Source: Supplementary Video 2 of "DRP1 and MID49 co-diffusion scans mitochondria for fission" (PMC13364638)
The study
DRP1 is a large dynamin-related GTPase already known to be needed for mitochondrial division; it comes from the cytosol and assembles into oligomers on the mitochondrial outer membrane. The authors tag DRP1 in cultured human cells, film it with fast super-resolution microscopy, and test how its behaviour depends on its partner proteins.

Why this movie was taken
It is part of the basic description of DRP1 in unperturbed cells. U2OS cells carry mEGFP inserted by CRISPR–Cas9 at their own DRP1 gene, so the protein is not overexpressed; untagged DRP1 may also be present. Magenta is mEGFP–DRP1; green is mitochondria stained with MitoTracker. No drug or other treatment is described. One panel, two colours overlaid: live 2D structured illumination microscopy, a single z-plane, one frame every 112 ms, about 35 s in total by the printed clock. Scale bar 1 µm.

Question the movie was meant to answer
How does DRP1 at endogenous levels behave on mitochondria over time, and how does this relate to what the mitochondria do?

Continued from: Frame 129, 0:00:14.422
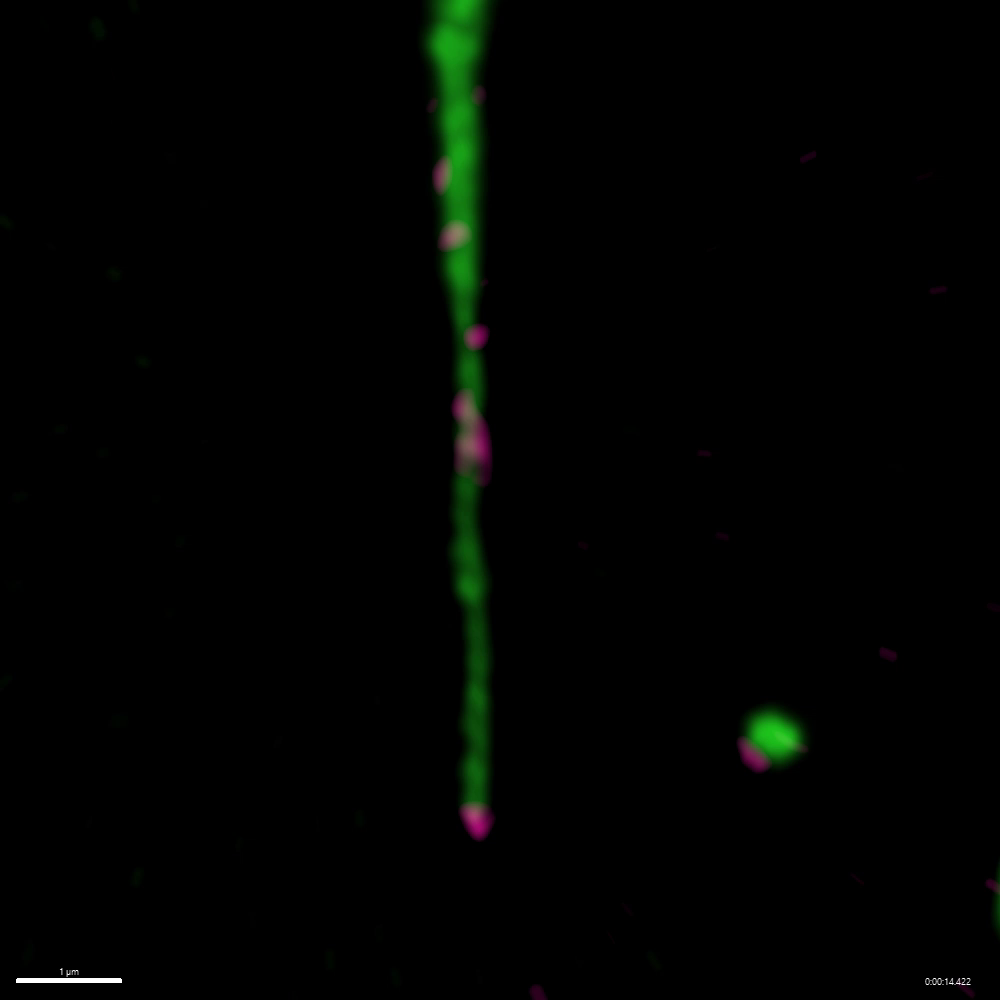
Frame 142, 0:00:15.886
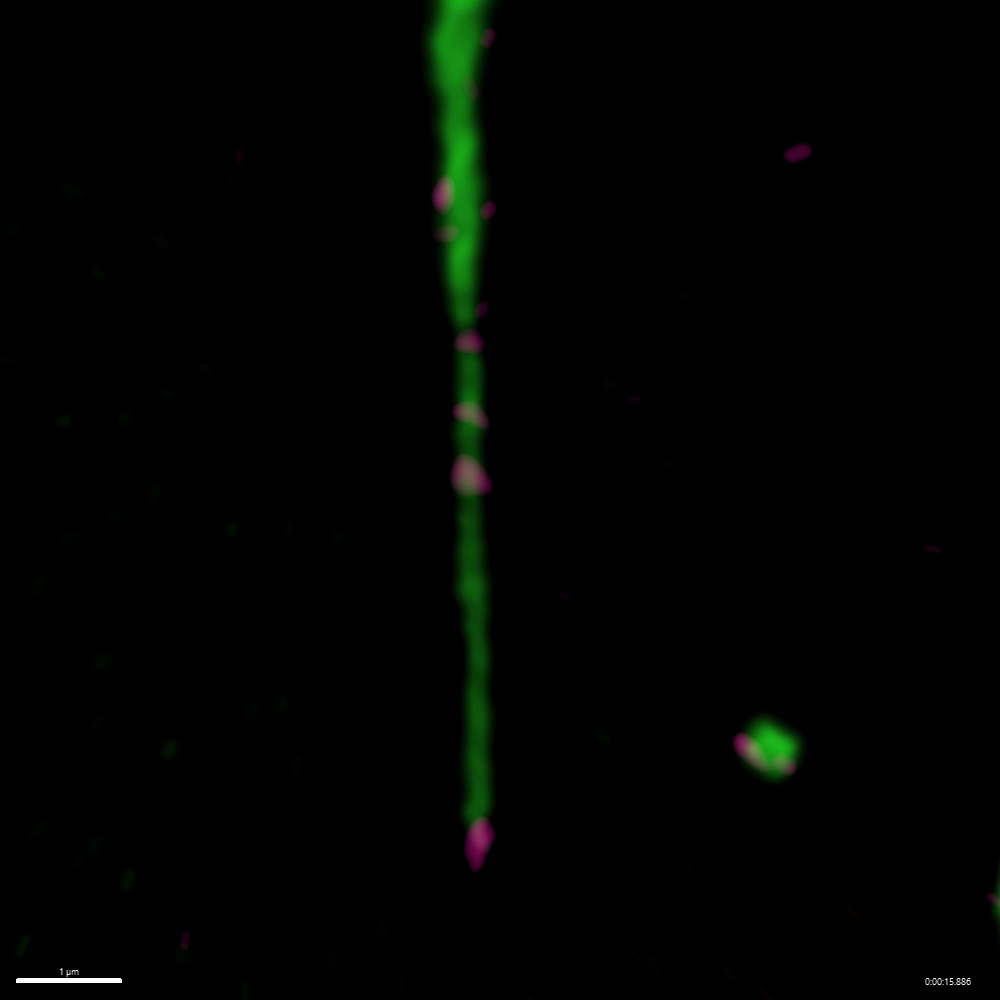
The joined mid-tubule oligomer divides into two separate DRP1 structures, and the mitochondrion still stays whole. The shoulderward structure emerges more than twice as strong as the piece that had arrived, while the other keeps only about three quarters of the earlier assembly's signal, so the two had probably joined and then shared subunits unequally. In other work, DRP1 assemblies also merge and later split (PMC4755738). The shoulderward part holds its place, narrows into a thin band across the tubule and dims; the other moves about 0.25 µm tipward and compacts, spanning the full width, with the tubule no thinner beneath.

At the shoulder, the DRP1 cluster stretches along one flank, then shifts onto the thin tubule, leaving a faint spot behind. It now spans the narrow junction, a plausible constriction site, although it has dimmed.

On the swollen segment, the cluster nearer the shoulder fades while the other slides tipward and a small one appears on the opposite flank, so turnover continues. The tip advances about 0.15 µm, its DRP1 cap lengthening beyond the matrix, and the tubule's bulge smooths out; tension on the tip could explain both. The round mitochondrion gains a second DRP1 patch beside the first.

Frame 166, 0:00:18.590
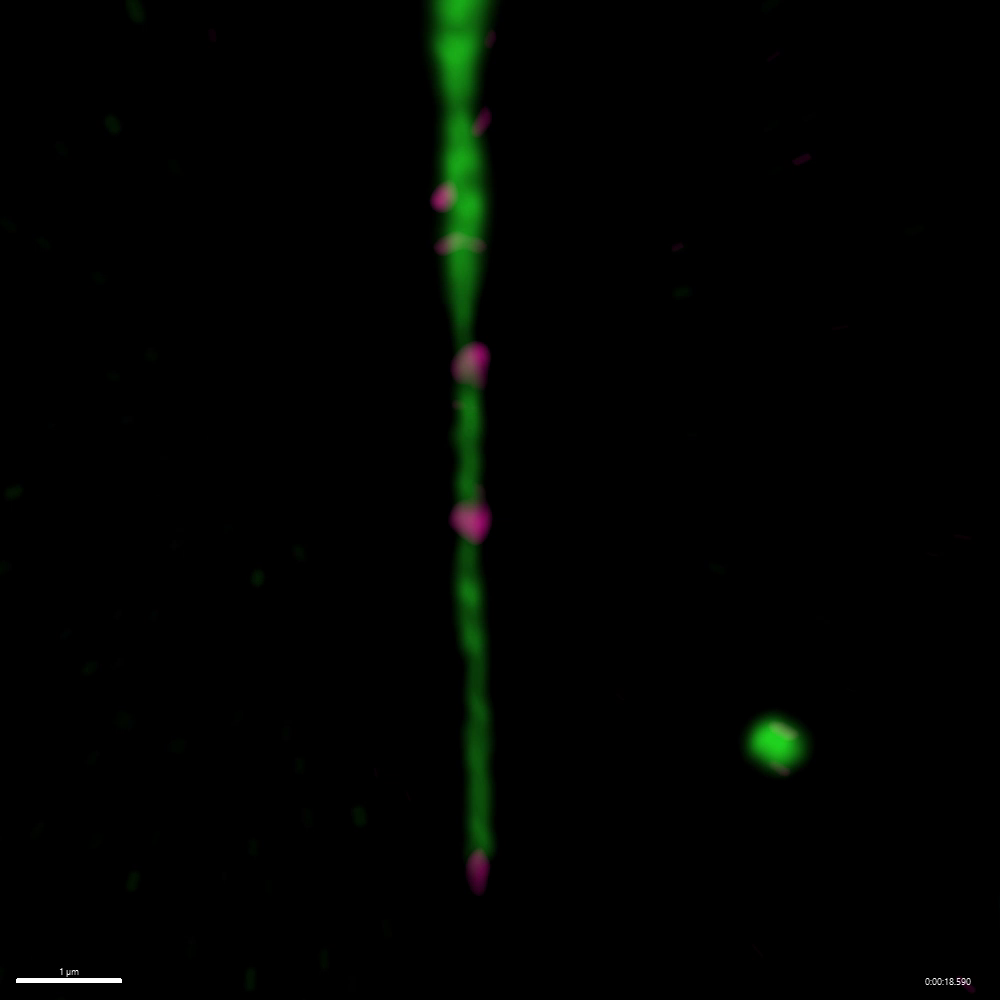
DRP1 is building up at the shoulder and moving along the thin tubule, and the mitochondrion still stays whole. The shoulder cluster brightens early, as the thin band tipward of it fades to almost nothing, so subunits may have moved between them, though cytosolic exchange is as likely. It then switches flank and enlarges over the last half second until it spans the junction. MitoTracker signal narrows to a fine taper on the shoulder side facing the wide portion, making this the best constriction candidate on the thin tubule so far.

The mid-tubule assembly holds still for over a second, then stretches along the tubule and compacts at its tipward end, ending about 0.4 µm away. A nearby bulge barely shifts, so the oligomer itself is moving, probably by gaining subunits ahead and losing them behind.

Near the wide portion, a neck forms, losing roughly a quarter of its MitoTracker signal. A small DRP1 cluster appears on one flank about 0.2 µm tipward but does not encircle it. On the swollen segment, one cluster spreads across as a thin band without visible narrowing. The tip extends about 0.2-0.3 µm, still carrying its cap, while the round mitochondrion's DRP1 shifts to another edge and shrinks.

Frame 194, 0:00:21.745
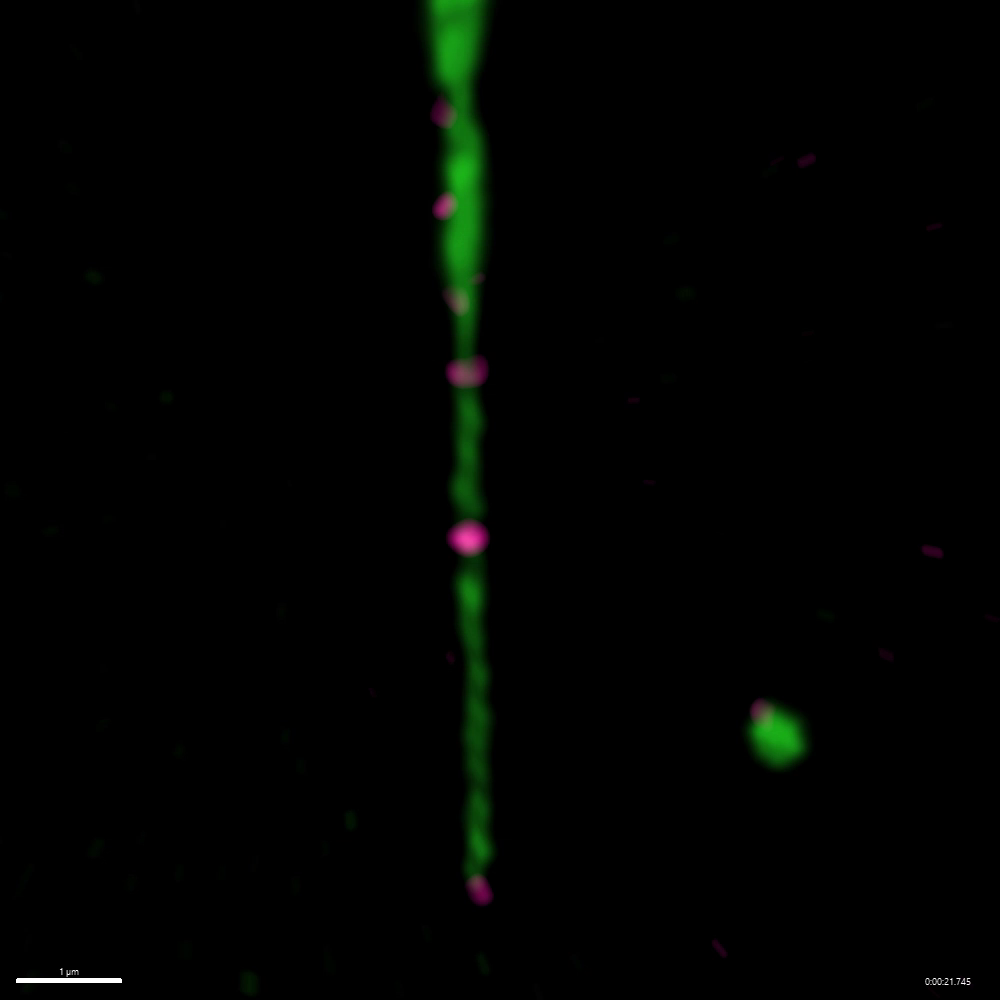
DRP1 is concentrating into a compact mid-tubule assembly, now the strongest constriction candidate. It moves only about 0.15-0.2 µm tipward in three seconds while rounding up, brightening and continuing to span the tubule. From about halfway through, MitoTracker signal becomes faint just tipward of it, and by the end it tapers on the shoulderward side too. This fits GTP-driven tightening as subunits join, or oligomer growth where ER or actin is already squeezing; faint matrix signal still suggests continuity, so I would not call division. I had favoured the shoulder, but its cluster flattens into a dimmer band without severing the tubule.

Toward the wide mitochondrial portion, the neck narrows only slightly further as one flank's cluster fades and another appears on the opposite flank. DRP1 sits beside this neck rather than encircling it, so other forces may be narrowing it. The thin band on the swollen segment shifts to the opposite flank, leaving a faint remnant, and drifts about 0.3 µm toward the shoulder, nearly fading before it strengthens again. A further cluster then builds on the first flank, still nearer the shoulder. One assembly winding around the membrane could explain this, though fresh recruitment is possible. The tip's matrix advances about 0.2 µm into its compacting cap, while the round mitochondrion exchanges its old patches for one on another edge.

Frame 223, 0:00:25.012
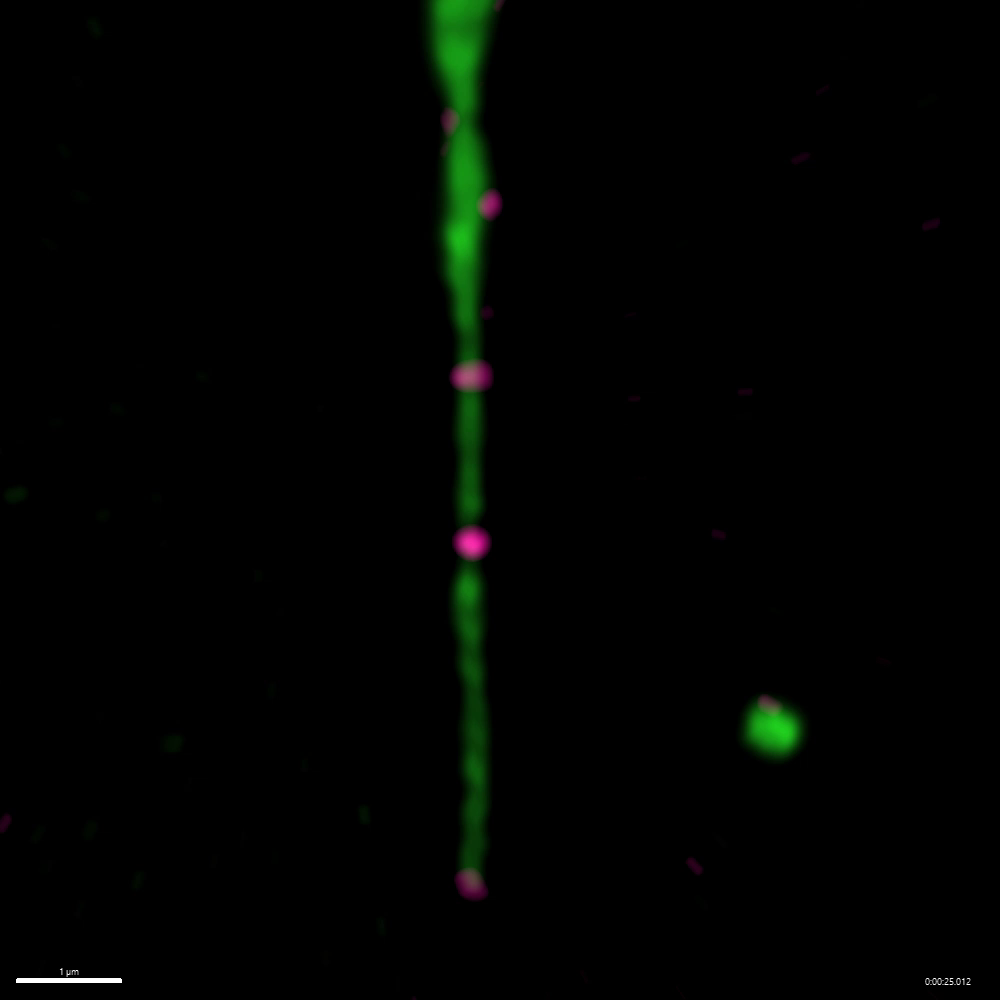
The mid-tubule DRP1 assembly has stopped travelling and held its site for about three seconds, as expected of an oligomer engaged around a constriction. It drifts only about 0.05 µm, stays compact across the tubule and ends slightly rounder. MitoTracker signal remains thin on both sides, but no gap widens and the two arms do not pull apart, so I see no division. Beneath the DRP1 the matrix signal persists at roughly half the level in the neighbouring arms, so the two arms are probably still joined.

The shoulder band also persists, shifting briefly toward one flank before spanning the tubule again, while the small clusters beside it mostly fade. On the swollen segment, DRP1 switches flanks within about half a second, with both sides briefly occupied; subunits may cross the membrane or turn over unequally. Near the wide portion, the neck thins briefly and recovers, staying about 0.24 µm wide with only a small cluster in its notch, so it is held rather than tightened.

The tip retreats and re-extends with its cap, ending near where it began. The round mitochondrion loses its patch, briefly carries a faint opposite one, then regains DRP1 near the first site.

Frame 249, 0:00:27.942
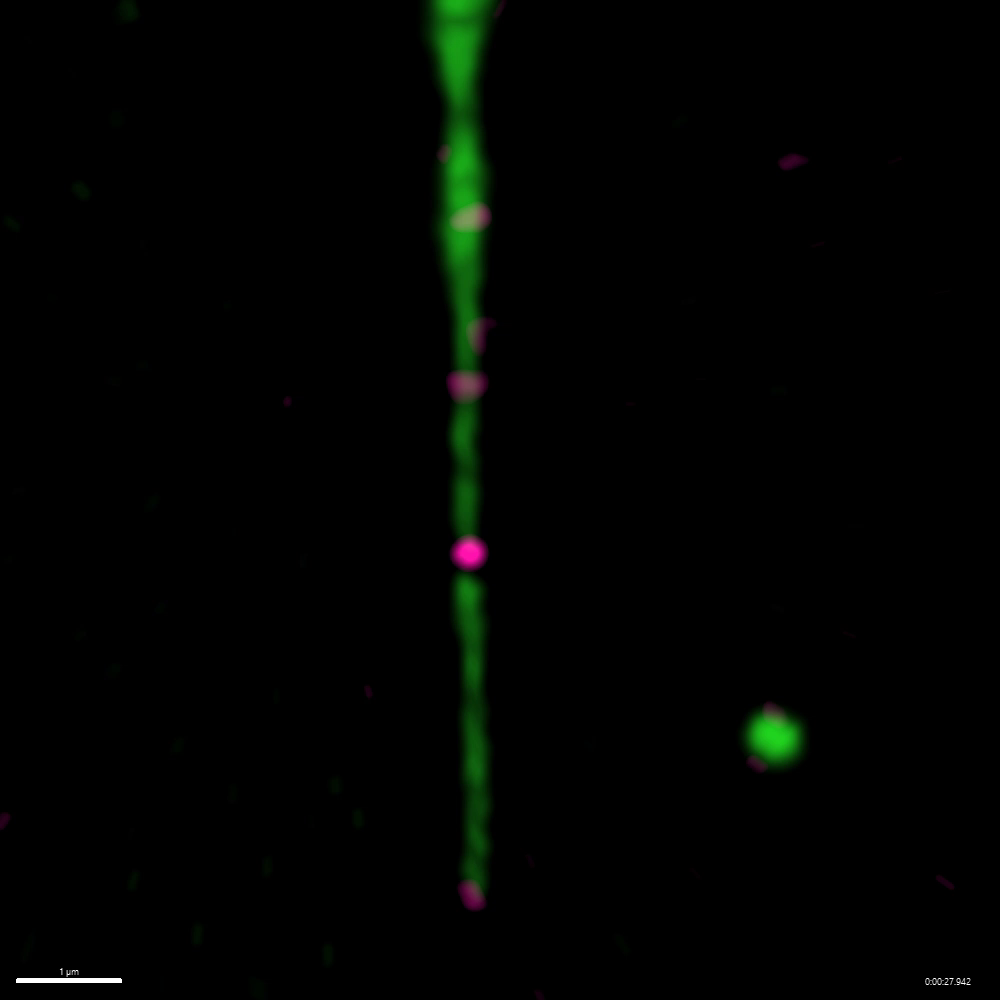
The matrix is being interrupted at the mid-tubule DRP1 assembly, which holds its site. DRP1 gains perhaps 15% early and then stays bright and compact, though its brightest part reaches the display limit, so later gains could be hidden. On the tipward side, the faint MitoTracker link shrinks until the distal arm ends in a rounded edge just short of DRP1, while the shoulderward arm still tapers up to it; beneath the assembly, matrix signal falls nearly to background. This could be late constriction or matrix separation before the outer membrane is cut. The arms have not recoiled, so division remains unproven. The assembly ends about 0.1 µm tipward, but the round mitochondrion and tip shift similarly, so it is probably carried along, not sliding.

The shoulder band dims and leans to one flank, then spans the tubule again, still without severing it. A small cluster on its shoulderward flank grows, then lengthens toward it, probably by recruitment. On the swollen segment, one flank's cluster spreads across the membrane without narrowing it. Nearer the wide portion, the notch cluster dims and shifts about 0.3 µm tipward, yet the neck loses roughly a fifth of its matrix signal, so local DRP1 is not visibly needed for this narrowing. The round mitochondrion swaps its patch to the opposite edge, then regains the first.

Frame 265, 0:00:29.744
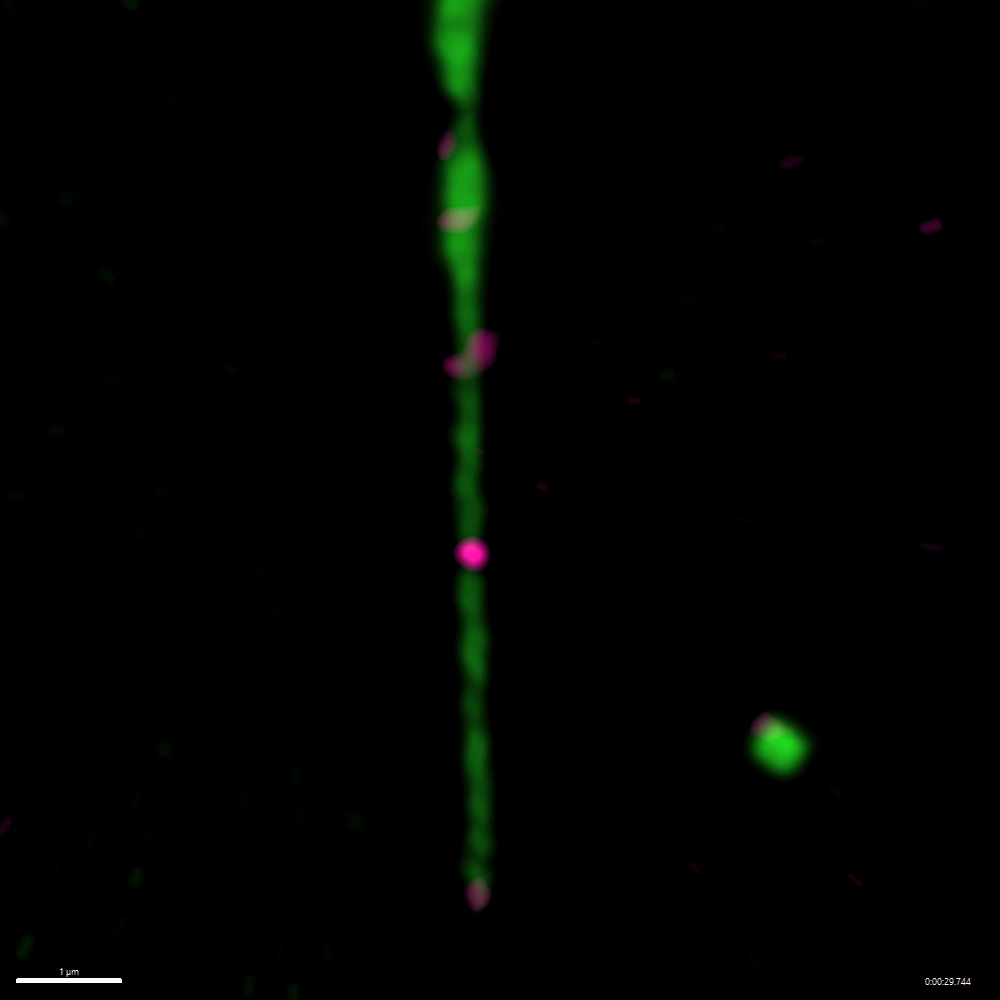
The mid-tubule DRP1 assembly keeps its grip and compacts slightly further, but the mitochondrion has not visibly parted. The assembly stays intensely bright and nearly stationary, and the distal arm's matrix now reaches slightly back toward it, closing some of the gap seen earlier. That weakens my suggestion of matrix separation, but MitoTracker signal beneath and just tipward of the assembly remains only a trace, so any remaining matrix link is very thin.

At the shoulder, two assemblies converge. The flank cluster brightens within about half a second and slides tipward, while the band shifts about 0.2 µm shoulderward; they meet as one slanted structure across the tubule, probably merging, without narrowing it.

Near the wide portion, the neck sharpens markedly, its MitoTracker signal halving while the swollen segment beside it fills. DRP1 strengthens only on the flank about 0.35 µm tipward, so ER, actin or membrane tension may be squeezing there. On the swollen segment, DRP1 shifts across to the opposite flank. The round mitochondrion quickly loses one patch while its other grows, then shrinks.

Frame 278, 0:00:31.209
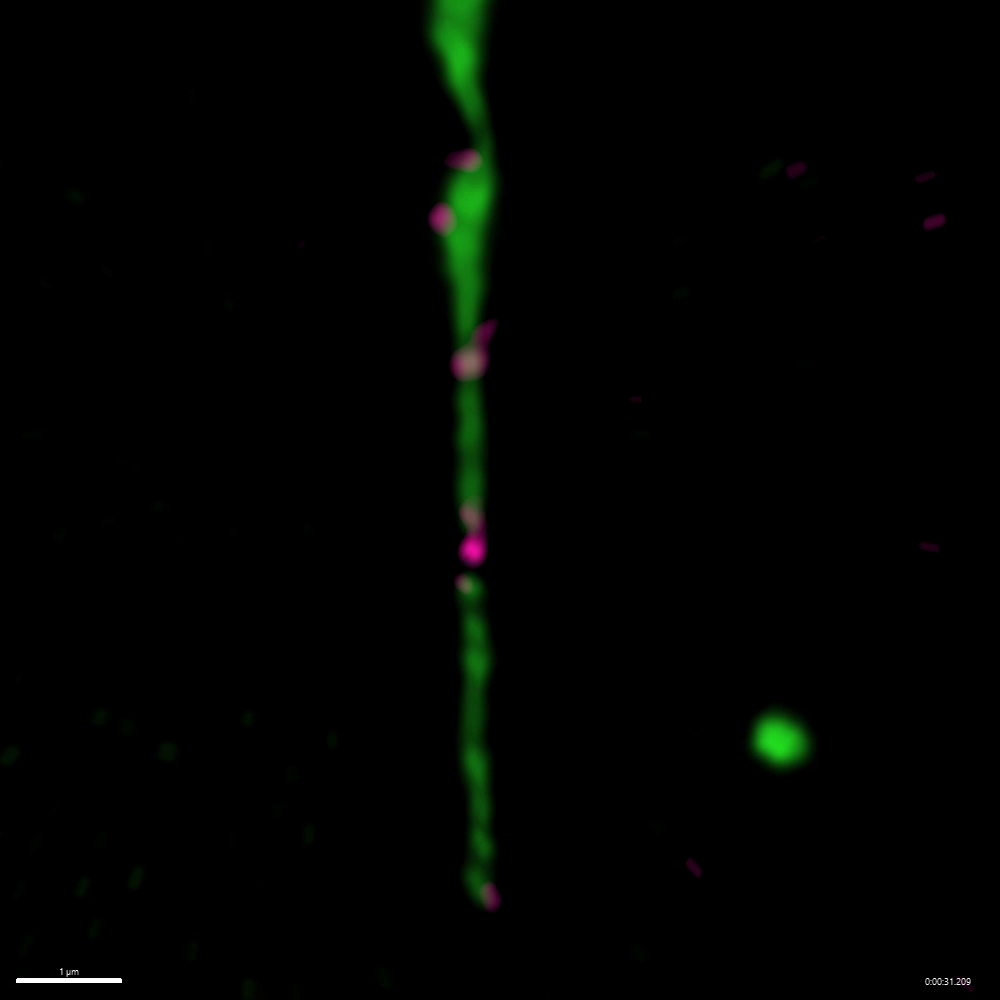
The mid-tubule assembly is now coming apart across a clear matrix gap, the strongest sign of division so far. After holding steady for about half the interval, it extends a tail shoulderward, and DRP1 soon caps that arm's end; by the last frame a small spot also marks the distal arm's end. The MitoTracker gap widens from roughly 0.3 to 0.45 µm, mostly as the shoulderward arm draws back, so my doubt about matrix separation now looks too cautious. DRP1 sharing between two new ends fits scission, but an unstained membrane thread could remain.

At the shoulder, the merged structure rounds up across the tubule while its flank portion thins to a tail, so subunits probably consolidate there. Near the wide portion, the neck bends sideways and its narrowest point shifts tipward, toward a cluster rotating into the notch; an external pull probably contributes. On the swollen segment, DRP1 gathers on one flank. The round mitochondrion loses its patch, and the tip's cap slips sideways.

